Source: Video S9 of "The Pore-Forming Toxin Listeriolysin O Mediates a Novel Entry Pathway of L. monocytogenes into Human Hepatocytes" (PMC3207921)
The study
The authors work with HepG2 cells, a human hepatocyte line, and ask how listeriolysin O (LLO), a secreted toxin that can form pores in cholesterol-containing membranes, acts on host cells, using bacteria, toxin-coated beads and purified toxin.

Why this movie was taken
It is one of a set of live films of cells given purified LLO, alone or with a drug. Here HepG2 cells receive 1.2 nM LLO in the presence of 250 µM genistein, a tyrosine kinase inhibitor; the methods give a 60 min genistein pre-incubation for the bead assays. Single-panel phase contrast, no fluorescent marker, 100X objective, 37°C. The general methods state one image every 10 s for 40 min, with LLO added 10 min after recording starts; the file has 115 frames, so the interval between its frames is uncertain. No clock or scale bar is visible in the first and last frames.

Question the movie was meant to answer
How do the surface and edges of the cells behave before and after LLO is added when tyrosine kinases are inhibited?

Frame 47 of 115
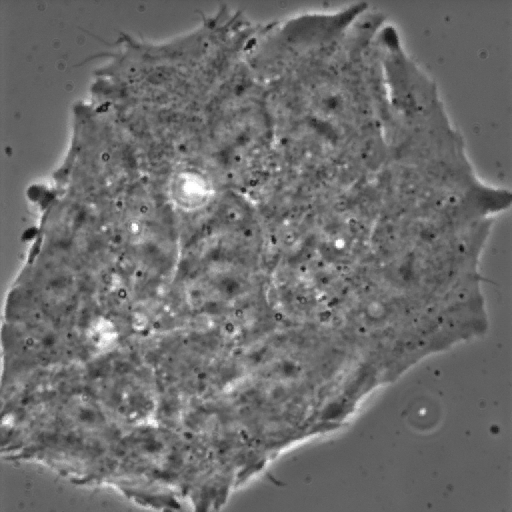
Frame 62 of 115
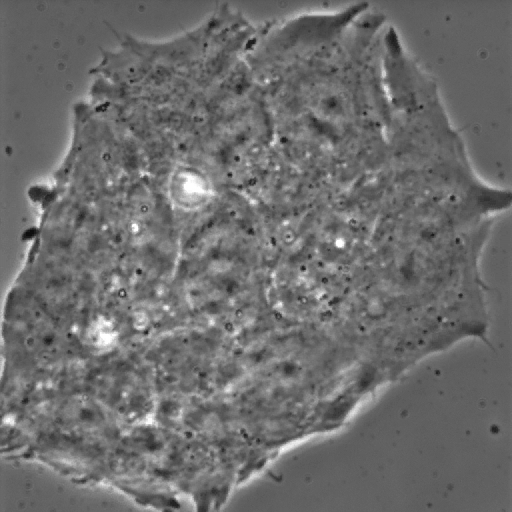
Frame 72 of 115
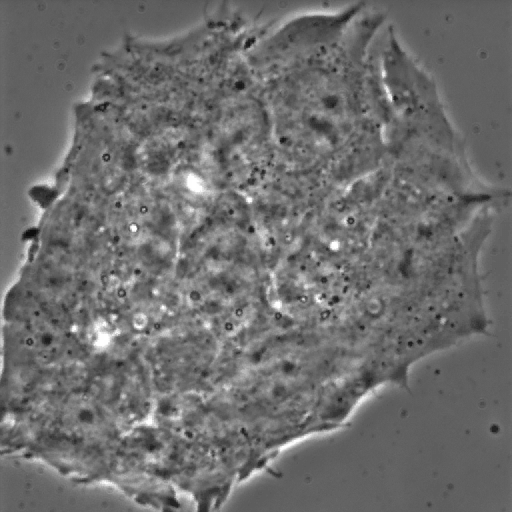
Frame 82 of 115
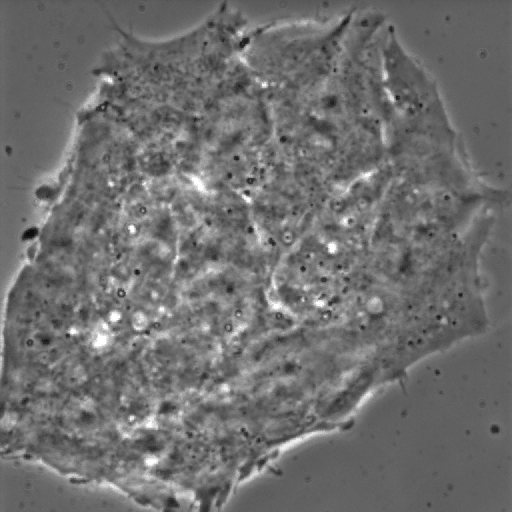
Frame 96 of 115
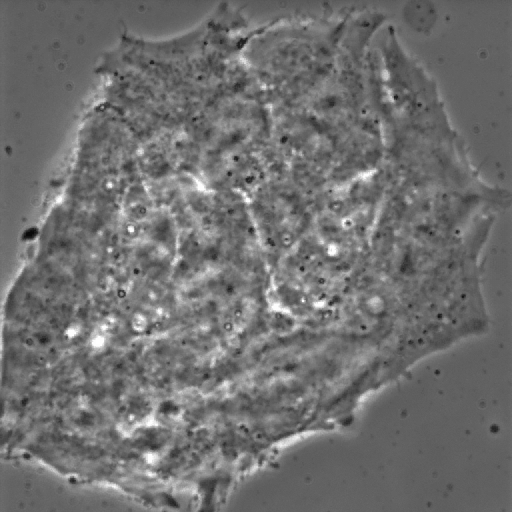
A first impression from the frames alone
A canaliculus-like lumen loses its ring and collapses to a streak in a few frames. Seen: the compartment keeps a bright core and concentric rim through frame 66. The rim fades at 69, the core is compact at 72, and only an oblique streak aligned with a junction-like line remains by 75-79. It does not recover by 115. Known: hepatocyte canaliculi are actomyosin-lined and can contract and expel fluid. Inference: this may be a canalicular contraction or a breach of the junctional seal, delayed about 12-13 min after probable LLO addition. A bile lumen as a toxin- or genistein-sensitive structure would be a hepatocyte-specific effect that an edge-focused assay would miss.

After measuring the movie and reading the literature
A fluid pocket between liver cells collapses
In one film of drug-treated liver cells, one round fluid-filled pocket, possibly a tiny bile space, shrank to a streak about twelve minutes after a bacterial toxin was probably added, while several nearby seams between cells brightened; the cause is untested.

The causal question cannot be settled here. There is one ringed lumen, in one island, in one film; no genistein-only film, no canalicular or junction marker and no z-stack. The comparison that is available counts against toxin specificity.

The observation itself is sound. A round, phase-bright body with a concentric rim lies on a line between cells and keeps its shape for almost 60 frames, including the disturbance at frames 31-32 that is probably toxin addition. It then shrinks slowly and loses its rim in a step at 70-73, leaving a streak that never refills. Core area falls from about 580 to 256 pixels by frame 79 and to about 207 at the end, and rim contrast from 0.40 to zero. Refocusing-like jumps occur at 68 and 73, but shrinkage starts earlier, background sharpness is unchanged, and larger focus excursions earlier did not remove the rim.

The first reader missed that other parts of the island change too. Three of four measured lines between cells brighten from frames 62-66, the fourth dims, and the bright halo at the island edge fades gradually without a change in outline area. Whole-island frame correlation also dips, but that dip overlaps the refocus jumps and is weak evidence. The best reading is loss of fluid from a canaliculus-like lumen during a wider change in cell shape or contact, at about 40 percent. An ordinary canalicular contraction is nearly as likely: such cycles, with emptying into small channels, are documented every 20-30 minutes in human hepatocytes, longer than the film left to run.

The other films give little help to the toxin hypothesis. Abrupt collapse is seen in none of five. The one comparable ringed lumen, in Video S7 with the same LLO dose and no genistein, persists. A bright pocket under non-pore-forming LLOpL shrinks by some 80 percent, more slowly. Line brightening appears in S7 and S6, but a smaller late rise appears with LLOpL and the measure drifts in the cytochalasin film.

In the passages read, the source paper uses this film only to report absent ruffling; Figure 9, the one genistein figure, shows no lumen. LLO weakens an intestinal barrier at higher doses and Src inhibition worsens LLO permeabilisation in HeLa cells. These make a less protected seal possible, not shown. What remains new is the setting of a single event: a known kind of lumen behaviour in HepG2 cells given LLO and genistein.

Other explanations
(a) Ordinary canalicular contraction and evacuation, coincident with the treatment: about 35%. For: human hepatocyte canaliculi open and close every 20-30 min in phase contrast and empty into small ones (PMC4867683); the S10 pocket, without pores, goes from 749 px (67) to 352 (91) and 140 (103), a decline starting at a similar time after addition. Against: no reopening in about 14 min, and other lines and edges change too. Neither is decisive, because the film is shorter than one published cycle.
(b) Compression by swelling cells without a breached seal: about 12%. For: the source paper reports swelling and lysis with LLO in calcium-free medium. Against: outline area constant, edge halo falls, lines brighten; cell height was not measured.
(c) Not a canaliculus but a vacuole, dome or attached body that burst or left: about 10%. For: no marker or z-stack. Against: it lies on a junction line and narrows to a streak aligned with it.
(d) Focus or display artefact: about 3% for the lumen collapse itself. Against: a check.
(e) A genistein effect without toxin: cannot be assigned separately. About 30 frames before the jump were stable in the presumed presence of the drug, but there is no genistein-only film for the later period.

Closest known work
Nearest: PMC4867683 (passages opened). Spontaneous contraction, evacuation and drug-induced lasting constriction of canaliculi in HepaRG and primary human hepatocytes by phase contrast. Same: a bright saccular lumen emptying into smaller spaces. What is left as new: only the setting, one event in HepG2 with LLO plus genistein.
PMC4472510 (passages opened): LLO lowers Caco-2 barrier resistance, claudin-1 and actin rearrange. Differs: intestinal, higher dose, no lumen, no genistein, no dextran leak.
PMC12959841 (passages opened): Src inhibition increases LLO permeabilisation and alters myosin remodelling in HeLa. Differs: no lumen, dasatinib.
PMC6669444 (passages opened): perfringolysin O actomyosin remodelling in HeLa; no lumen.
PMC8272035 (not opened, abstract only): canalicular dynamics and tight junction disruption with drugs in HepaRG.
Searches for pore-forming toxins on bile canaliculi returned no such paper; search covers titles and abstracts only.

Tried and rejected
Measurements against the reading: S7 lumen persists (1.6x background: 2,168 px at 31, 2,066 at 100), though at 1.45x it shrinks about 10% (2,822 -> 2,528) and it had already shrunk before LLO (2,393 -> 2,055 at 1.6x, frames 1-25), so slow shrinkage does not need toxin. S10 pocket shrinks under LLOpL, with a partial rise at the end (140 -> 308 px). LLOpL film also gains ridge area late, and cytochalasin film drifts. Left junction line in S9 dims. Correlation dip confounded by jumps at 68 and 73.
Rejected measures: object tracking with a merging threshold; S6 lumen area, which alternates between about 730 and 1,530 px; S10 at 1.5x, merged with a neighbouring fold. Outline swelling tested: none. Video S1 (calcium-free, no toxin) has wide bright gaps and no closed ringed lumen, so it is not a matched control. Not run: a correlation using only frame pairs between the two refocus jumps.

